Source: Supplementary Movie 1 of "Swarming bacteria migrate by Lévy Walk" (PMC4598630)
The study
The authors mix a few fluorescent bacteria into dense swarming colonies on agar, follow single cells over time, and analyse the statistics of their paths.

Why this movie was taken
It shows the raw tracking at high magnification (63x objective). Wild-type Bacillus subtilis 3610 is mixed with a small fraction of the same strain expressing a red fluorescent protein (mCherry); the caption gives about 0.2% labelled, the text about 1:100. Filming is in the outer region of the expanding colony, several cell layers (about 3 µm) thick, on 0.5% agar. Only labelled cells are visible, as pale spots on grey; the unlabelled majority fills the dark areas. Single panel, 100 × 100 µm (about 0.17 µm per pixel). Red dots and coloured lines are overlays not explained in the paper, probably the tracked cells' current positions and their paths. The caption says real-time; acquisition at 63x was 100 frames per second, but the movie's frame interval is not stated and no clock is printed.

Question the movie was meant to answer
How do individual cells move within a dense swarm, and what do their paths look like?

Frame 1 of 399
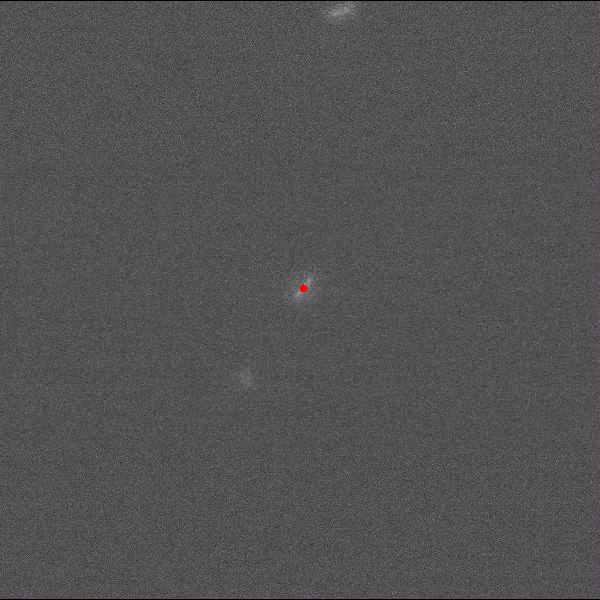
A *Bacillus subtilis* swarm is a thin, wet sheet of rod-shaped cells that spread together over agar. From other work, swarming cells carry many flagella over the cell body. These bundle and rotate to push the rod along its length, while secreted surfactin lowers surface tension and helps the fluid film spread. At this density a cell's path depends on more than its own propulsion: neighbours collide with it, align with it, and carry it in shared, swirling flows. The experiment probes how these influences combine in one cell's path, by using mCherry to pick out rare cells among otherwise equivalent neighbours.

Three mCherry cells are detectable here, so the seemingly empty field between them is presumably packed with unlabelled swarmers. The central cell, which carries the tracking dot, and the one at the upper edge are elongated, each a few micrometres long and pointing in different directions, as expected for rods. The third, below the central cell, is much fainter; it probably lies at another depth in the roughly 3 µm layer or holds less mCherry. No path has been drawn yet, and a single frame cannot show speed, direction of travel, or whether a cell is swimming or being carried.

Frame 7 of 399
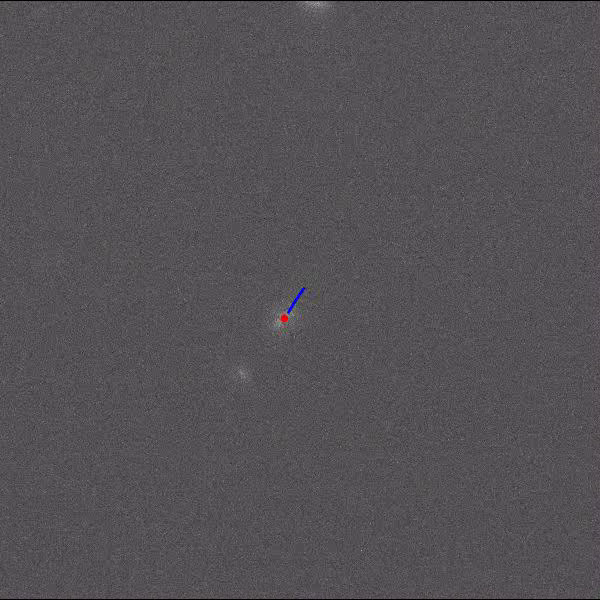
The tracked *B. subtilis* cell makes a nearly straight run, advancing about 6 µm, or more than a body length, without reversing. It travels along its long axis, as expected if a flagellar bundle pushes the rod from behind, although aligned neighbours moving the same way could also carry it. Its steps lengthen from roughly 0.8 to 1.0–1.2 µm per frame, perhaps because it joins a faster stream or meets less obstruction. The unknown frame interval prevents conversion to speed.

The cell at the upper edge moves in a different direction and swings its long axis round before partly leaving the field, so it steers as it advances, probably turned by collisions or a local swirl. The faint cell drifts only about 1 µm, roughly at right angles to the tracked cell's heading. These differences argue against the whole layer sliding uniformly. The faint cell could be slowed by crowding or by drag near the agar, but its depth is unknown.

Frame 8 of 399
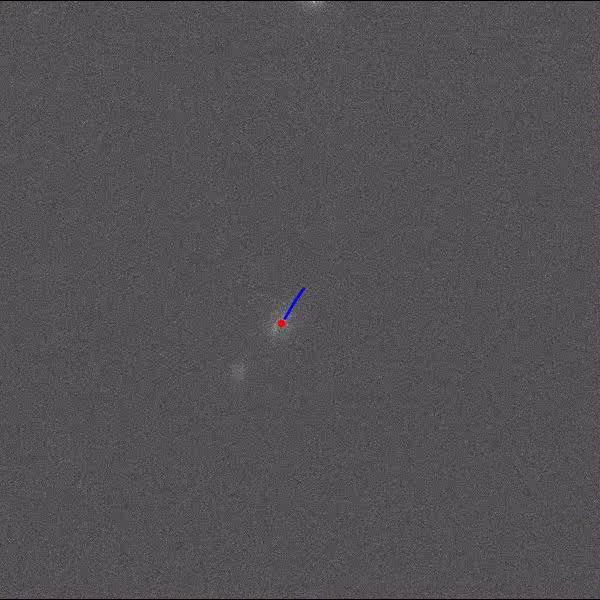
The tracked *B. subtilis* cell keeps running in the same direction, adding another step of about 1 µm with its path still nearly straight. Whatever drives it, its own flagellar bundle, a stream of aligned neighbours or both, has not yet been disrupted by collisions. The latest step is no longer than the one before, so there is no sign of further acceleration.

The faint cell shifts by roughly 0.7 µm, still moving almost at right angles to the tracked cell's heading, so it continues its earlier drift. This one step is more than half of what it had covered in the previous six. If this lasts, the cell is not simply held back by drag near the agar, and it may have been nudged or caught by a local flow. Its blurred signal makes one step uncertain, and the blur could mean a change in depth or just image noise. The cell at the upper edge continues to leave the field.

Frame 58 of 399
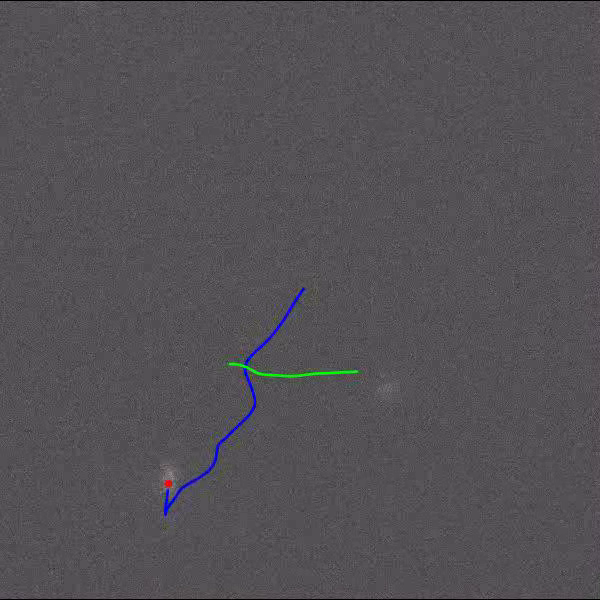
The tracked *B. subtilis* cell keeps one general heading for most of this interval, then doubles back. Its meandering path bends by tens of degrees every 5–10 µm, as expected if collisions or shifting flows deflect a cell that keeps propelling itself. Its pace falls from about 1 µm per frame almost to a standstill, near 0.1, at a hairpin turn, after which it picks up speed again and travels back about 5 µm. While it is nearly halted its body pivots steadily through more than 110°, lying crosswise at the turn and along the new path afterward. The end that led before the turn leads again after it, so the cell swung round rather than backing up, probably after being blocked.

The fainter cell speeds up to nearly 0.9 µm per frame and crosses this path almost at right angles, so it was not held fast by crowding or agar drag. Their signals overlap where the brighter cell first bends, making a collision possible, but the cells could have passed at different depths. The fainter cell later slows; its track ends while it remains dimly detectable.

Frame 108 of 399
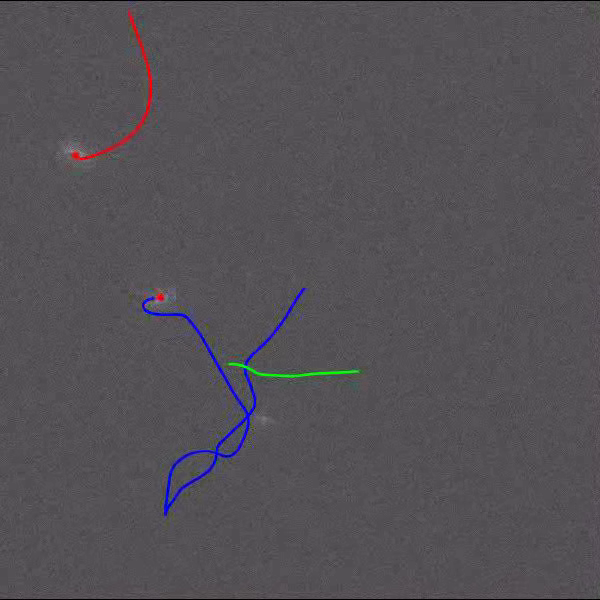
The tracked *B. subtilis* cell alternates between meandering and a long, fast run. After its hairpin it weaves back alongside its old route, crossing it, at about 1 µm per frame. It then runs almost straight for nearly 20 µm at up to about 1.8 µm per frame. Propulsion and flow probably add up here, with the cell caught in a stream of aligned neighbours. It drops to about 0.6 µm per frame as it bends and to about 0.5 in a tight U-turn, perhaps where it leaves that stream or meets opposing cells. Its body swings round through the U-turn, so the same end keeps leading.

Another mCherry cell enters from the upper edge and sweeps through a smooth arc of roughly 30 µm, turning by more than 90° at 1.2–2.2 µm per frame before slowing sharply at the end. Such gradual steering fits a swirl better than one collision. The faint, untracked cell turns back too, covering about 20 µm unevenly and pausing partway, so doubling back is not peculiar to one cell. Mixed long runs and short turns are visible, but these few paths cannot establish their statistics.

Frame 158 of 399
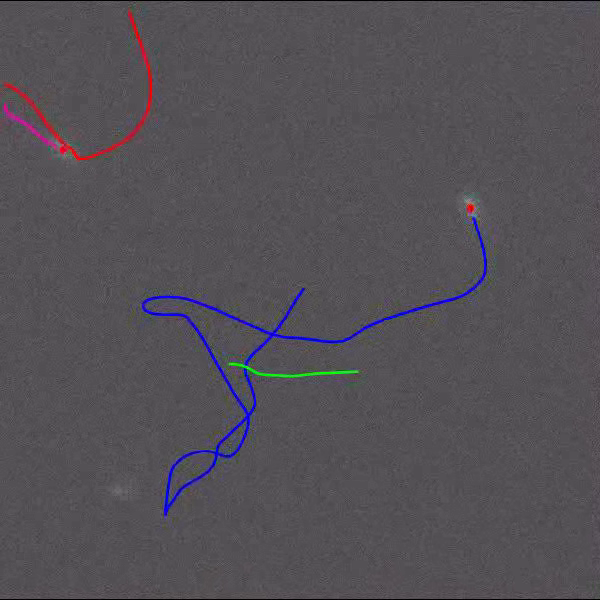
The tracked *B. subtilis* cell recovers from its U-turn and makes its longest excursion yet, about 70 µm of path. It keeps roughly one heading through shallow bends and builds up to about 2 µm per frame, then turns nearly 90°. It brakes at this curve, falling to about 0.7 µm per frame, and regains about 1.8 once past it. It never comes close to a halt as it did at its hairpin, and its body swings toward the new heading slightly before the path does. That fits a glancing contact or passage from one stream of neighbours into another better than a head-on block, though its own thrust and the flow remain inseparable.

The mCherry cell in the upper corner ends its smooth arc with an abrupt, slow turn, more like a collision, then leaves the field at about half its earlier pace. A cell later enters nearby and travels back along almost the same corridor, perhaps the same one returning. If both were carried by flow, the local current reversed; independent swimming or different depths could also explain it. The faint cell creeps, then speeds up to about 0.8 µm per frame, heading away from the tracked cell, so pace changes locally rather than across the whole layer.

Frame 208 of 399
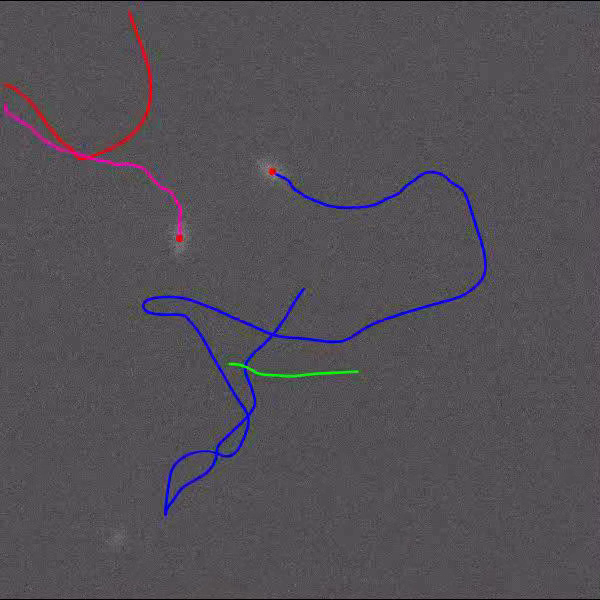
The tracked *B. subtilis* cell loses its fast run and turns again, so its previous curve becomes a wide loop of more than 180°. Its pace falls from above 1 to about 0.5 µm per frame around the bend, recovers to about 1, then drops to 0.6. It also starts bending the opposite way with its body along the new heading, as if passing from one swirl into another, although successive collisions would also fit.

The second mCherry cell crosses the earlier path and leaves that corridor, so the corridor was no lasting channel. It slows from about 0.9 to 0.4–0.6 µm per frame while swinging nearly 90° in small kinks, perhaps from repeated bumps. These two cells end about 20 µm apart on headings that differ by roughly 125°, so any shared stream is probably narrower than that gap.

The faint cell, if it is the same one throughout, shuttles back and forth before moving away, covering over 20 µm for a net 7 µm.

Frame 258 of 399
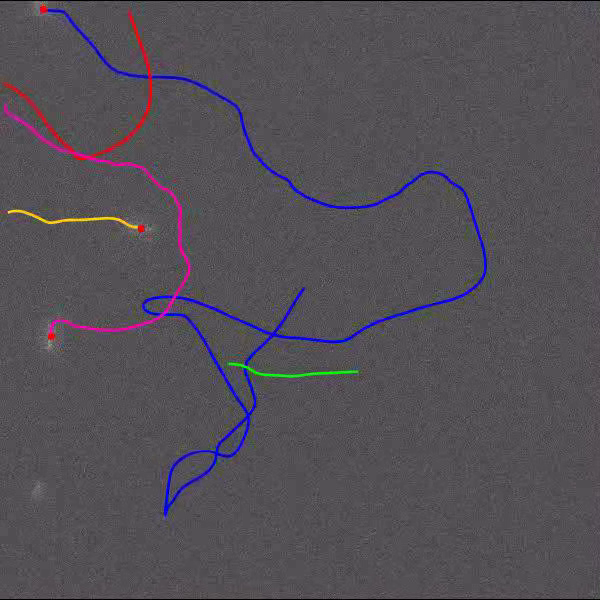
The tracked *B. subtilis* cell weaves about 50 µm toward the upper edge, first halting and then running. It drops to about 0.2 µm per frame for a few frames and resumes on nearly the same heading, as if briefly blocked and then released. It then reaches about 1.6 µm per frame and slows to 0.7 as it turns at the border. It bends first one way and then the other, including a sharp kink taken while accelerating. This weakens my suggestion of a second swirl, and short-lived streams or glancing contacts fit better.

The second cell creeps at 0.4–0.5 µm per frame, then more than doubles its pace as it rounds a smooth curve. A newly entered mCherry cell travels the opposite way about 15 µm from it. Their directions match opposite sides of one rotating swirl, though two self-propelled cells could coincide this way. The second cell then slows and turns sharply away from that circulation, perhaps after a collision or as the swirl breaks up.

The faint cell reverses again after about 4–5 µm, then moves steadily toward the side edge, so it alternates between back-and-forth motion and sustained travel.

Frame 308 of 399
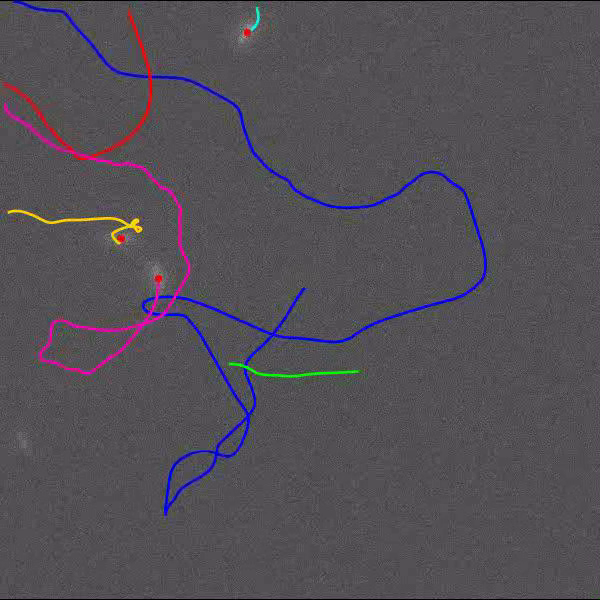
The second *B. subtilis* cell appears to move partly sideways, evidence that neighbours or flow carry it. While creeping at about 0.4 µm per frame through two sharp bends, its body lies steeply across its path for part of the way. Flagella push a rod mainly along its length, so self-propulsion alone explains this poorly, though blur limits the reading. It then accelerates to about 1 µm per frame, closes a loop and swings into line with its path, as if freed from crowding or caught in a stream.

Meanwhile the cell that had been running opposite to it stalls, making micrometre-sized loops as its body changes orientation, for a net shift of only about 4 µm. It may be jostled between opposing streams or be turning on its own. With one cell stalled and the other reversed, their suspected swirl did not persist.

The main tracked cell leaves the field. The faint cell travels about 10 µm, mostly parallel to the side edge, then turns back. Another mCherry cell enters on a short, curved path.

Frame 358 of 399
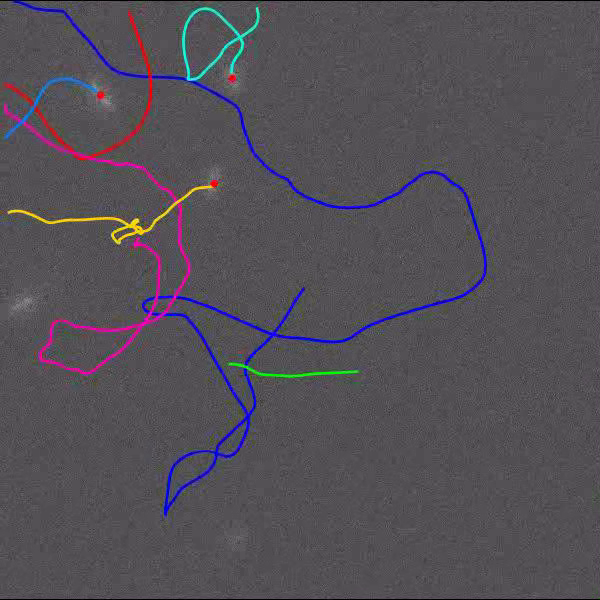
The faint *B. subtilis* cell, if it is the same one throughout, goes from shuttling to a long run. It starts near 0.2 µm per frame, reaches about 1.5, and covers over 45 µm for a net of almost 40. Trapping and long excursions are therefore probably phases of one cell's motion, not separate cell types, and lasting drag near the agar is unlikely.

The stalled cell escapes too, nearly straight at about 0.6 µm per frame. It then slows as its body swings across its path, probably through a new collision or crossflow. Just before that escape, the second cell closes to about 2 µm, their signals merge, and it turns back sharply. Its track ends there, but the cell itself can be followed without a break as an unmarked rod that moves about 20 µm away toward the side edge. The two cells part right after meeting, so contact is likely but unproven, since they could have overlapped at different depths.

The cell near the upper edge makes a slow hairpin, then speeds up to about 1.4 µm per frame around a roughly 10 µm loop, consistent with a small local swirl. Another mCherry cell enters on a curved path.

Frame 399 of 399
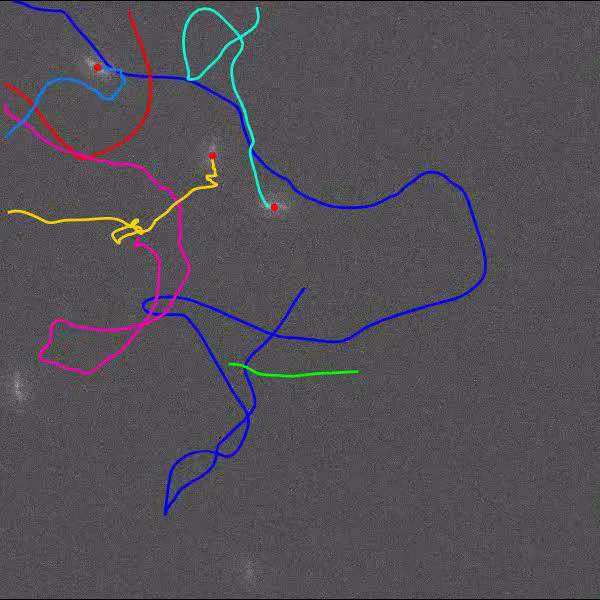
The *B. subtilis* cell that had entered on a curved path turns back without turning its body round. It slows to about 0.3 µm per frame and is shifted sideways, nearly at right angles to its long axis, so neighbours or flow probably push it. It then leaves at up to about 0.7 along its axis. Its tilt changes by less than about 50° while its course turns by about 200°, so the end that led now trails. This is backing up; in *E. coli* swarms, jammed cells escape in this way [PMC7326100]. Whether its own flagella or a flow reversed it is not visible.

The cell that had escaped stalls again. It zigzags within about 2 µm, partly across its body, probably hemmed in and jostled, then slides out along its long axis at about 0.3 µm per frame. The cell that had looped near the upper edge travels some 23 µm at 0.3–0.9 µm per frame, following part of the main cell's old route in the opposite direction, so that route was no fixed channel. It slows as its body swings at the end.

The rod that had met the stalled cell leaves over the side edge. A bright mCherry rod later enters nearby, perhaps the same cell. The faint cell creeps again after its long run. Trapping and travel thus recur in single cells, but these few paths cannot give the statistics.

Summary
In a *B. subtilis* swarm, each rod's path probably combines flagellar thrust with collisions and flows made by its neighbours. Rare mCherry cells reveal individual paths through this crowd; neighbours and flow are inferred, and frames cannot be converted to speeds.

The main cell ran nearly straight at first, then meandered and came almost to a halt at a hairpin (frames 1–58). It reached about 1.8 µm per frame before it slowed into a U-turn (58–108). It then covered about 70 µm at up to about 2 µm per frame, braking to about 0.7 through a near-90° bend (108–158), slowed through another turn (158–208), and after a brief halt wove out of the field (208–308).

Other cells also switched between travel and confinement. One stalled in tiny loops (258–308), escaped just after another cell met it (308–358), then zigzagged within about 2 µm (358–399). A faint cell, if it was the same one throughout, shuttled, ran for over 45 µm (308–358), then crept again. No path stayed a fixed channel, and nearby cells often differed in heading and pace, so the layer did not slide as one.

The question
The movie answers partly. It shows clearly what the paths look like: smooth, persistent travel over tens of micrometres, broken by hairpins, loops and slow, confined episodes. The main cell shows long runs and sharp turns (58–158), while another shows stalling, escape and renewed stalling (258–399). Gradual curves fit steering by flow, and abrupt kinks fit collisions, but with neighbours unseen neither cause is proven.

It cannot give the statistics. There are few paths, several are cut by the field edge, and long runs are the most likely to be cut. Whether run lengths have a heavy tail, as in a Lévy walk, needs many longer tracks.

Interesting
1. Some slow cells move partly sideways (258–308, 358–399), with the body 60–90° off the path for several frames. Fast cells line up with their path, typically within about 10°. Neighbours or flow may be pushing the slow ones. Confidence is moderate, because heading is less certain at low pace. Measuring body angle against velocity in brighter cells, alongside rare labelled non-motile mutants, would separate carriage from self-propulsion.

2. Single cells alternate between confinement and long travel. Traps may be transient jams or the meeting points of opposing streams, not a property of slow cells. Confidence is moderate for the switching and low for the cause. Imaging all neighbours while tracking labelled cells would show whether density or flow changes at escape.

3. Cells double back in two ways. The main cell's body swings round at its hairpin and U-turn, so the same end leads (44–112), while another cell keeps its tilt and leaves with its other end in front (358–399). Swinging may come from collisions or shear, and backing from flagella re-bundling at the other end, as in jammed *E. coli* swarmers [PMC7326100], or from flow. Confidence is moderate for the two forms and low for the causes, from few events. Labelling flagella and mapping local flow at turns, in wild-type and straight-swimming mutants, would test this.

